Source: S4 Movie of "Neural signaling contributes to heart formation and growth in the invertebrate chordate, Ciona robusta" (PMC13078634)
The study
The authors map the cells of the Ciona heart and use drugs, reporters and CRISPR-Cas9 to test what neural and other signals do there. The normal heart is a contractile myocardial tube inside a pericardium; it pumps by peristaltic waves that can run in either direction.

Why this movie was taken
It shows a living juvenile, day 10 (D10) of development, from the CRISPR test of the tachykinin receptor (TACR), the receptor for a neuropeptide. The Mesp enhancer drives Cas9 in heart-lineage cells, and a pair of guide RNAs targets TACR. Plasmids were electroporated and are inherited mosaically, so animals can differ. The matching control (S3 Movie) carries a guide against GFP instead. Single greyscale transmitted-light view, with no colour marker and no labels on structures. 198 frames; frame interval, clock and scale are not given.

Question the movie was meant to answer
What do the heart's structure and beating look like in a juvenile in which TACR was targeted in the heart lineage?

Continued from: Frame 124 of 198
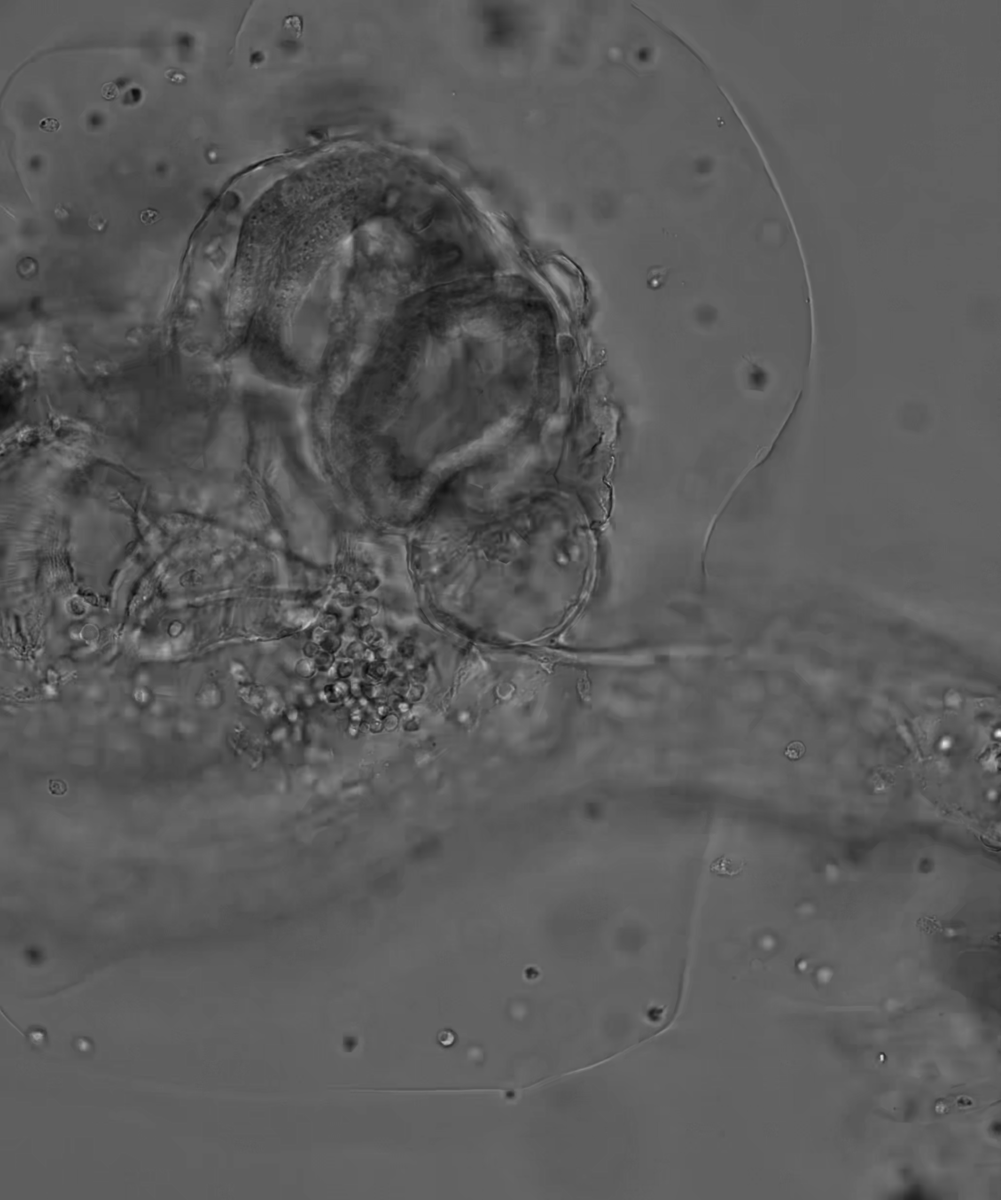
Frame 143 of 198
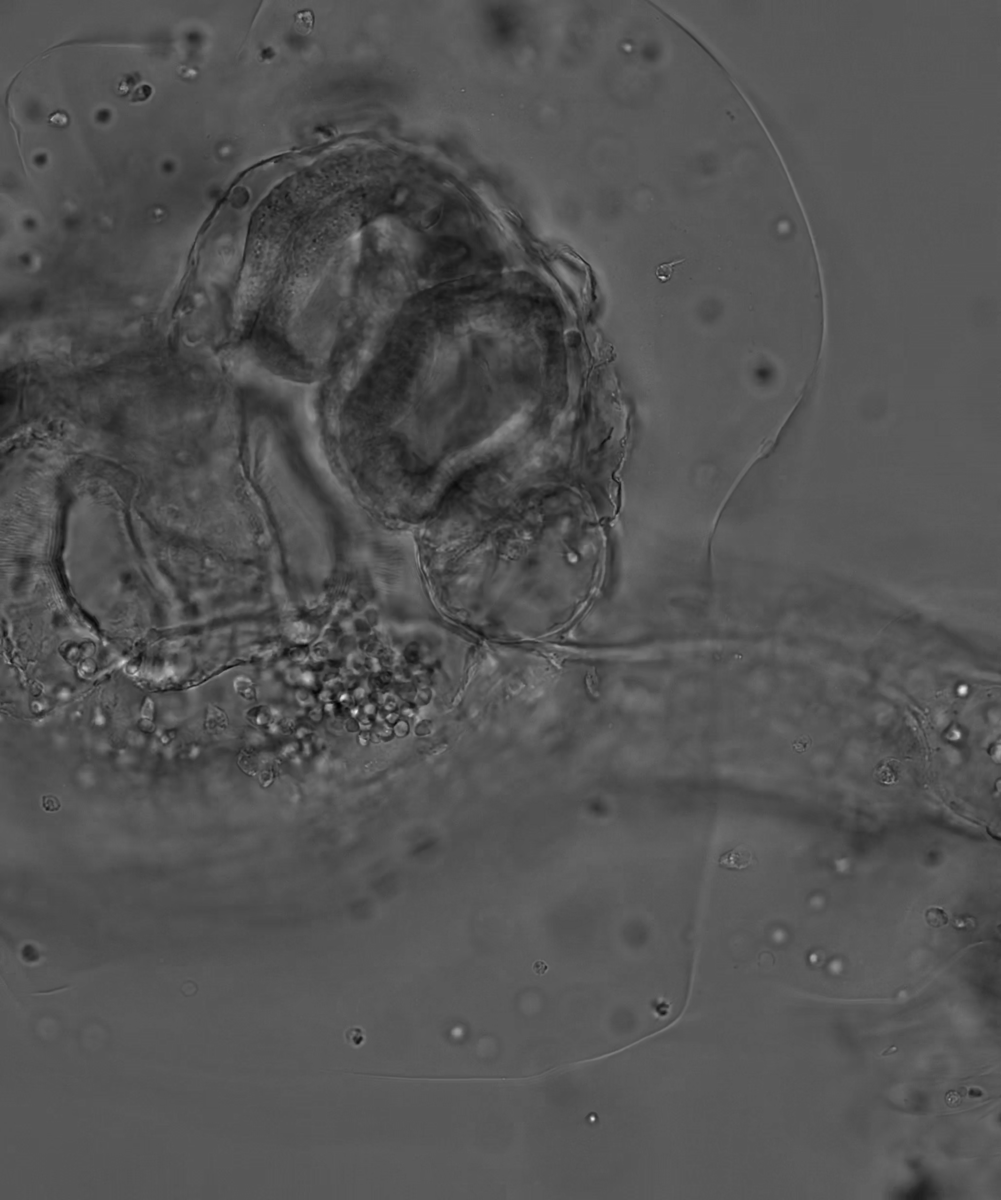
The heart muscle relaxes and then contracts three more times, at intervals of about four to eight frames. After each contraction the bunched tissue reopens into strands that fan from the gut-side clump across the presumed pericardium, and the fan is spread for most of the middle of the interval. In the last two frames the strands bunch again and the clump shifts toward the pharynx-side wall. The opposite sac wall and a bright rounded body beside it stay sharp and still through that last contraction, so a focus change explains it poorly. This supports the spread fan as the relaxed state. The spacing of the beats varies, so the rhythm is irregular.

The pharyngeal walls and gill-slit margins become clearer mid-interval, more likely through a change of focal plane than active opening. Gut, sac and packed blood cells drift together without a new squeeze.

The bright body holds its place and no travelling constriction appears. In the control movie, cells inside the tube are shifted from frame to frame by the beat; nothing here is moved that way. The TACR-targeted myocardium contracts repeatedly, but organised pumping is still not visible.

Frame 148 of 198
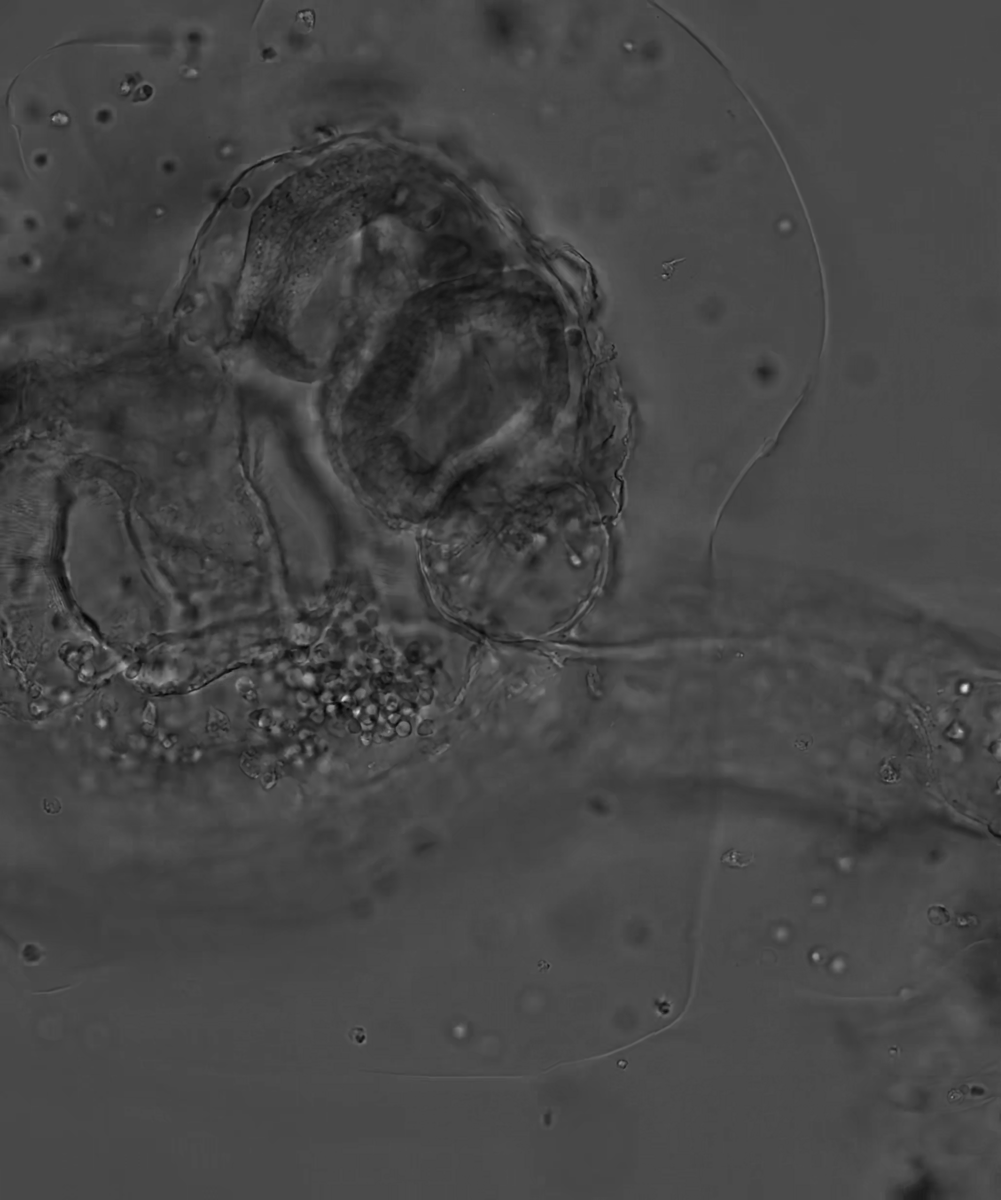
The heart muscle relaxes at once and then rests. The bunched tissue reopens within one frame step into strands fanning across the presumed pericardium, and it keeps nearly that arrangement in every later frame. The sac and gut shift together by only a small amount, so pressure from outside does not explain the reopening.

The quick return after a brief collapse, followed by a longer stay in the spread form, again supports the fan as the relaxed state: this heart makes isolated twitches separated by quiet periods. Elastic recoil of the stretched attachments to the sac wall may help reopen the fan.

The bright rounded body stays beside the same stretch of wall, so this relaxation draws no visible flow in the cavity. The TACR-targeted myocardium can contract and recover. Short quiet periods alone are not abnormal, because the control heart also stops for several frames at times, but between those stops it beats almost without rest.

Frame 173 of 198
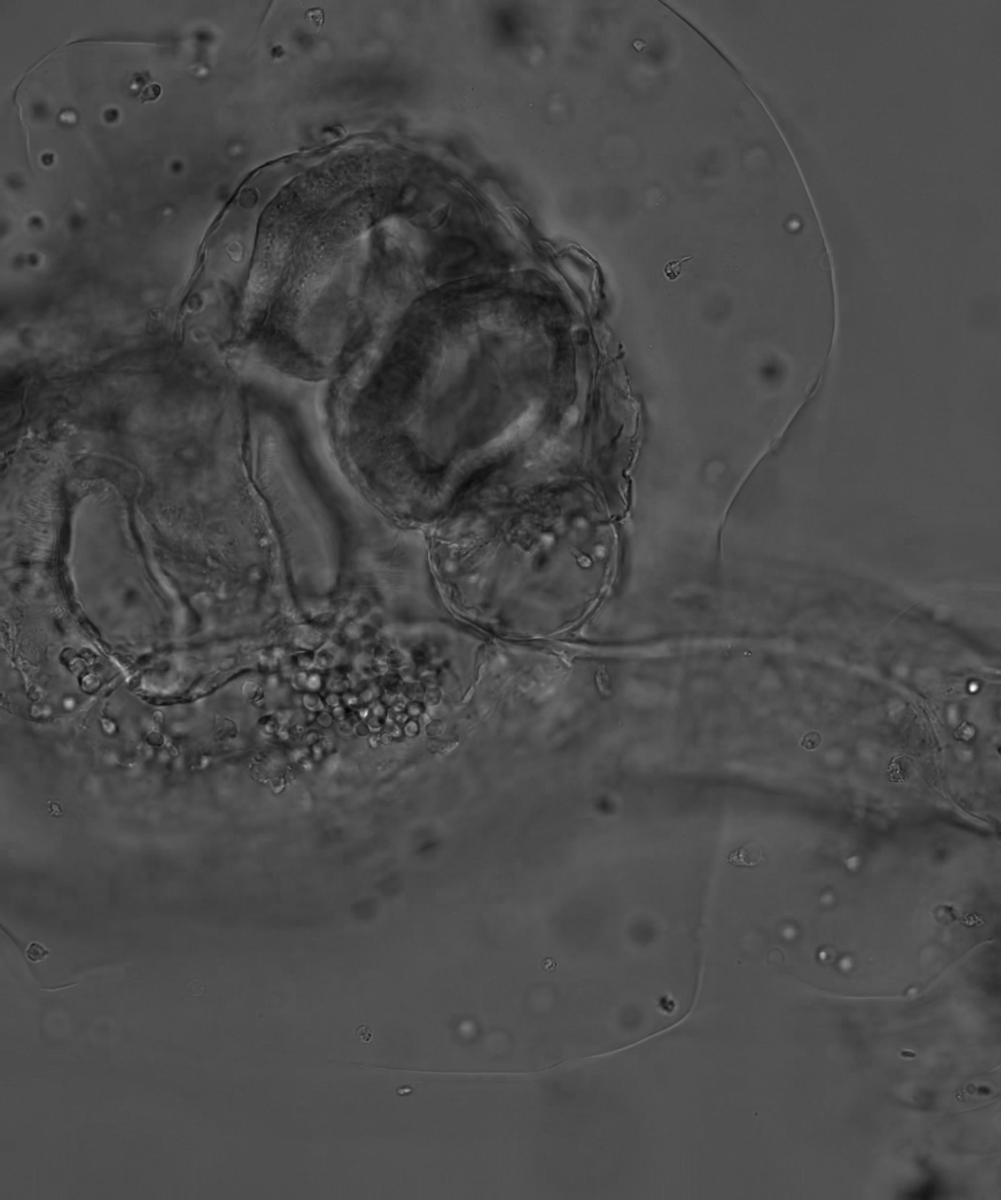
The heart muscle contracts four times in this interval and is relaxed in the current frame. After a long quiet spell the strands bunch and reopen, then do so again after about four, five and seven frames, so the spacing is uneven. In each contraction the fan loses its crisp radiating lines for about two frames, the clump blurs and shifts toward the pharynx-side wall, and that wall edges inward while the opposite wall holds still. Afterwards the fan returns to nearly the same arrangement. Strands anchored at both ends, shortening and then re-extending, remain the simplest explanation.

Gut, sac, tunic and stalk cells drift together without the convergence of a body squeeze, so these are beats of the heart itself. Fine striations along a gill-slit margin come into view midway and are probably its cilia.

The bright body keeps its place by the sac wall. The TACR-targeted heart therefore beats repeatedly and locally, with no travelling constriction or visible flow.

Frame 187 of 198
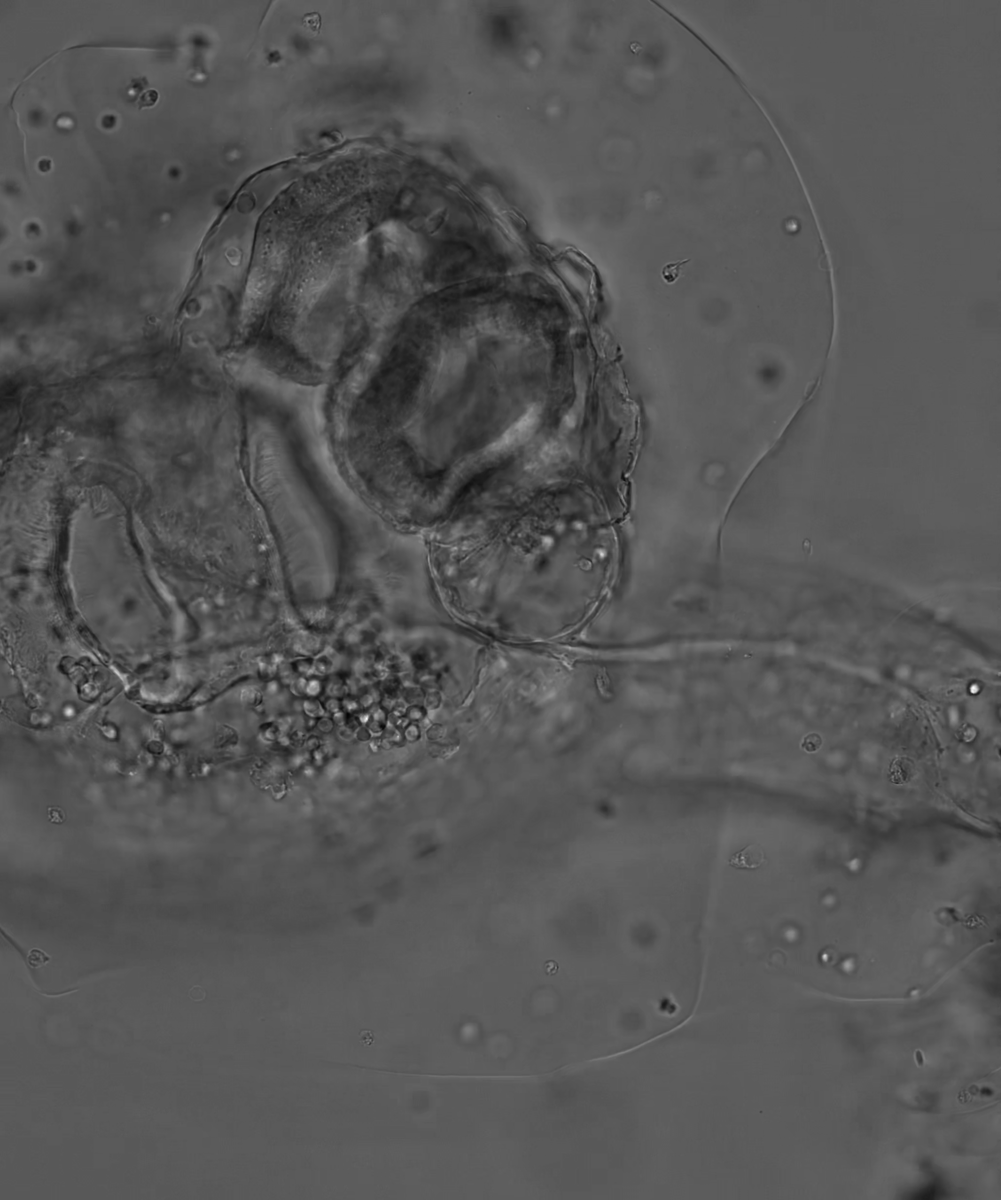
The heart muscle contracts twice in quick succession and then rests. The fan is spread at first, bunches for about two frames, reopens briefly, and bunches again only about four frames after the first contraction. It then reopens into strands fanning to the pharynx-side wall of the presumed pericardium and stays spread up to the current frame. In both contractions the clump shifts toward the pharynx-side wall and that wall moves inward, while the opposite wall and the gut barely move, so the myocardium itself drives the change.

The bright rounded body stays beside its stretch of wall, and no constriction travels along a tube. Neither contraction nor relaxation draws visible flow.

Fine, evenly spaced lines sharpen along the gill-slit margins, fitting rows of cilia. The clearer view is probably optical; slower beating is possible, but these frames cannot show it.

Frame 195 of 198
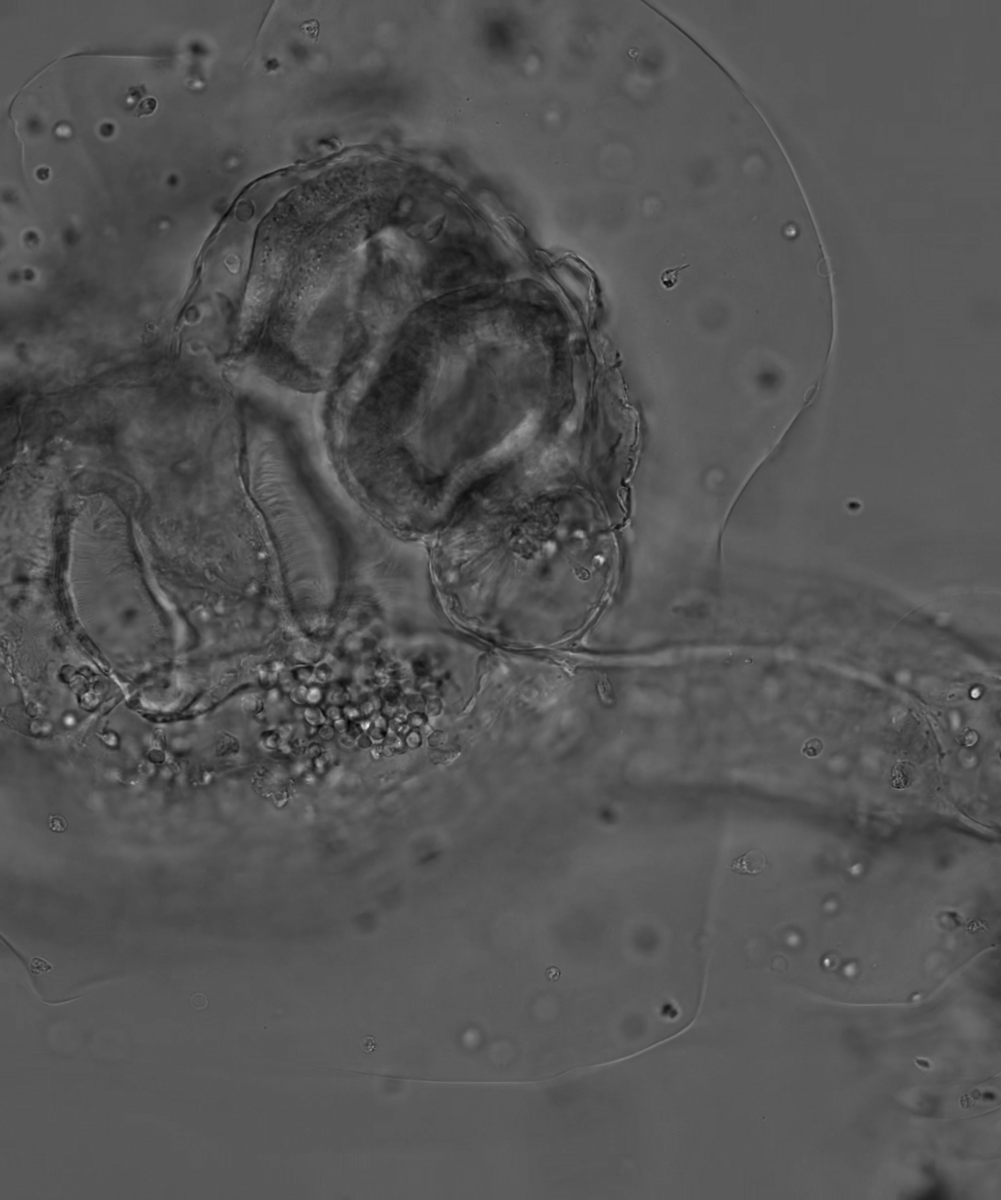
The heart muscle stays relaxed throughout this interval. Strands keep fanning from the gut-side clump to the pharynx-side wall of the presumed pericardium in every frame, with no collapse like the earlier ones. Together with the frames before it, this is the longest quiet spell so far, about a dozen frames. The control heart also stops for a similar time, so one such pause need not reflect the loss of TACR. The small rounded bodies beside the clump shift only slightly relative to one another, probably from local jostling, so flow is still not evident in this animal.

The gill slits show more: evenly spaced lines now extend across much of one slit and change pattern between frames. I earlier read these as rows of cilia, but they could equally be metachronal wavefronts, where neighbouring cilia beat slightly out of step. Changing patterns favour cilia that still move. Ciona's gill cilia can be arrested by nerves, but the sharper view may be only a focus shift, and nothing here ties it to the heart.

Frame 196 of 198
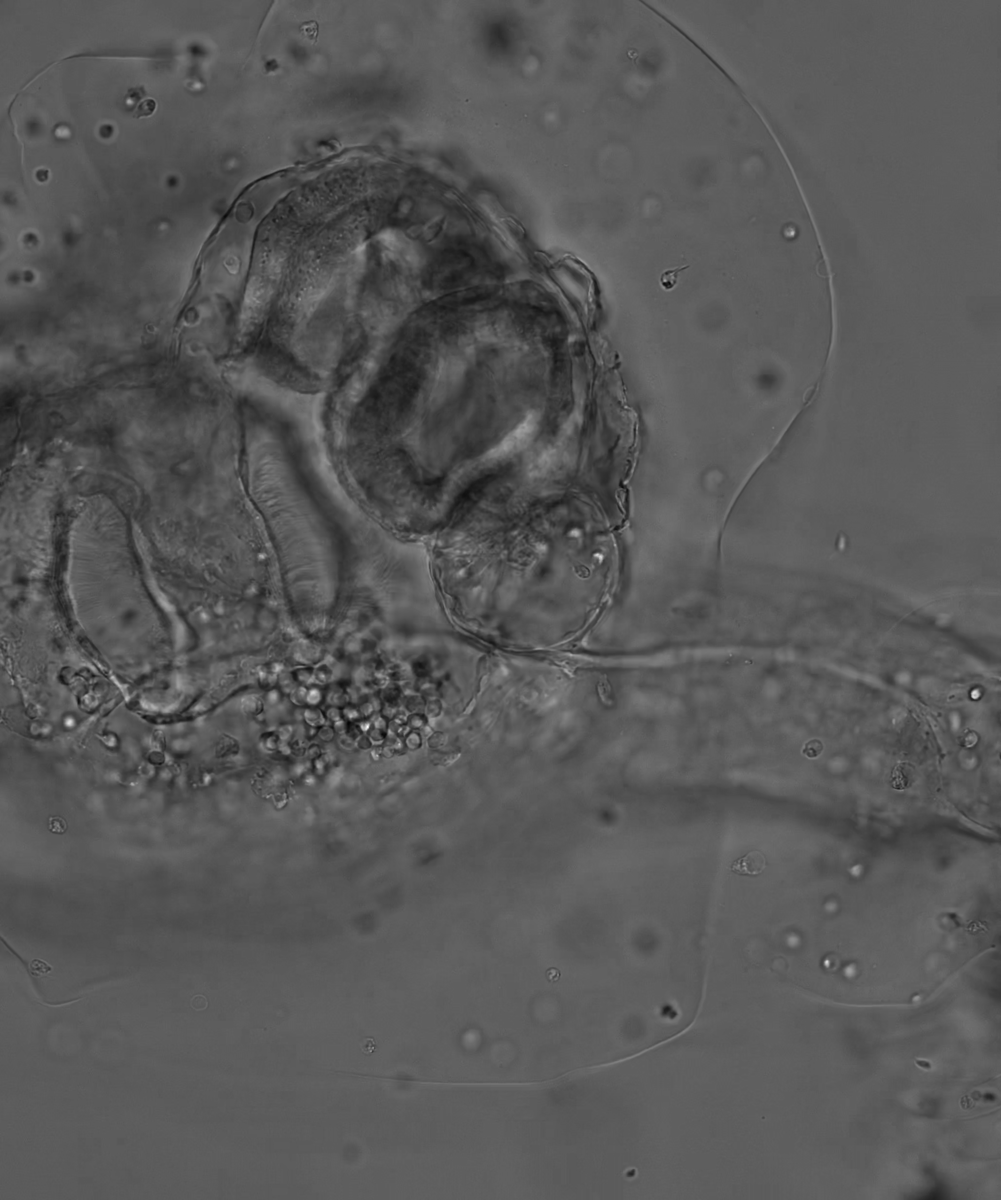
The heart muscle contracts again, ending its longest rest with a quick twitch. Within one frame step, the crisp strands fanning to the pharynx-side wall of the presumed pericardium give way to shorter, bunched tissue. The central clump loses its dark, compact outline and shifts slightly away from the gut and toward that wall, which itself edges inward. The gut, the opposite sac wall and the rounded cells on the far side of the clump stay nearly in place and sharp, so neither a body squeeze nor a focus change explains this well.

Clump and wall drawing together is again what shortening strands anchored at both ends would produce. The beat after the pause looks like those before it, so the muscle had not lost its ability to contract.

No constriction travels along a tube, so this TACR-targeted myocardium still seems to twitch locally without visible flow. The lines in the gill slit change only slightly, consistent with moving cilia.

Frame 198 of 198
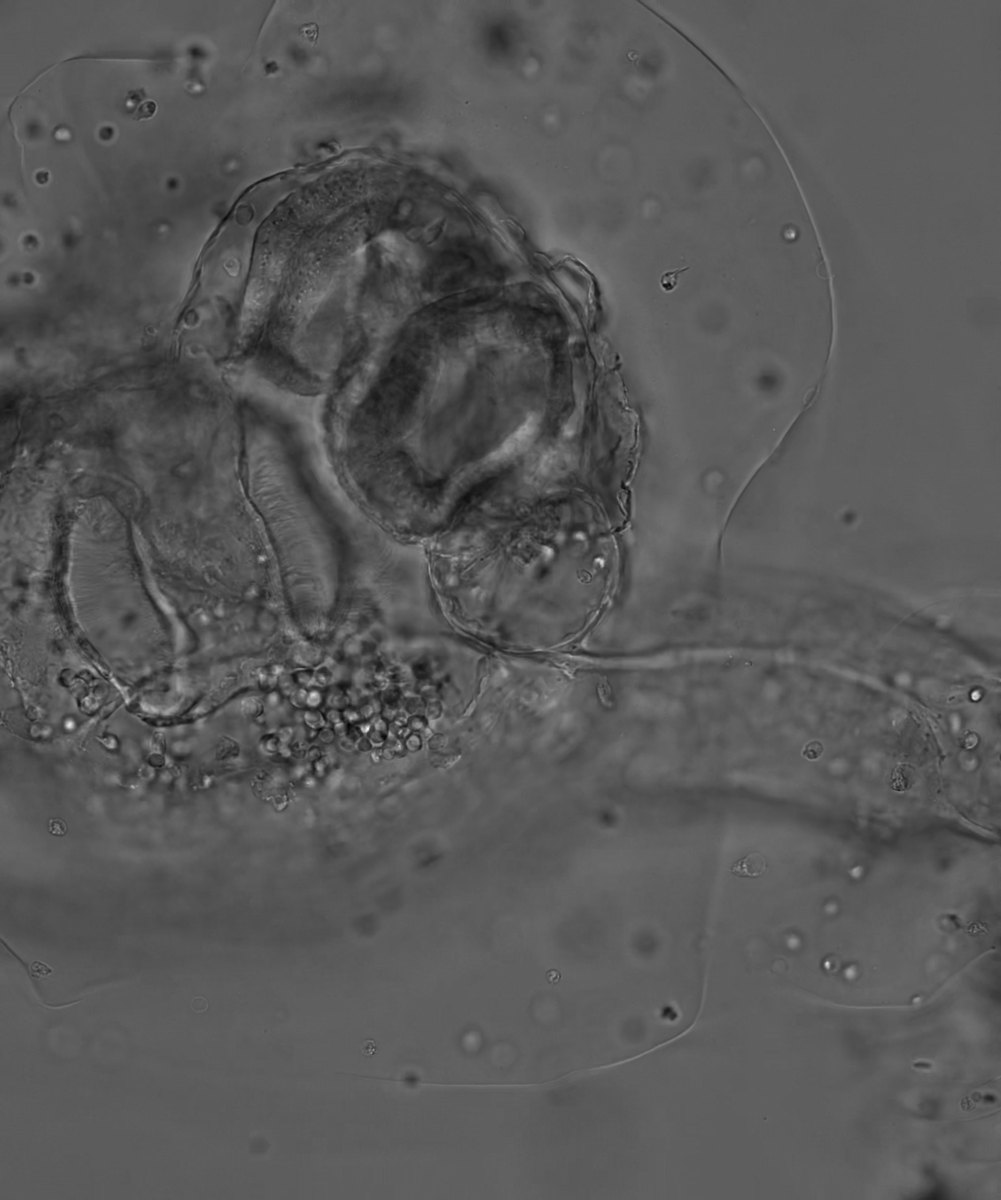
The heart muscle relaxes after its twitch. It is still bunched in the first of these frames, then lengthens back into strands reaching the pharynx-side wall of the presumed pericardium. By the last frame the fan is crisp, the clump is compact and dark again, and that wall has eased back outward, while the gut and neighbouring cells stay still. This supports strands anchored at both ends, with elastic recoil probably helping to re-extend them. The lines in the gill slit change pattern, fitting cilia that still beat.

Overall, this TACR-targeted heart beats: about 28 contractions in 198 frames, four to fourteen frames apart, each over within two or three frames. I never resolved an open tube, a travelling wave or driven flow. The dark body beside the clump stayed almost where it began. The matching control, by contrast, shows a tube wall sweeping across the sac every four or five frames and cells moving inside it. The defect here therefore looks like one of heart shape and coordination, with contractility kept. Blaming TACR loss would still need more animals and proof of editing, given mosaicism and a single focal plane.

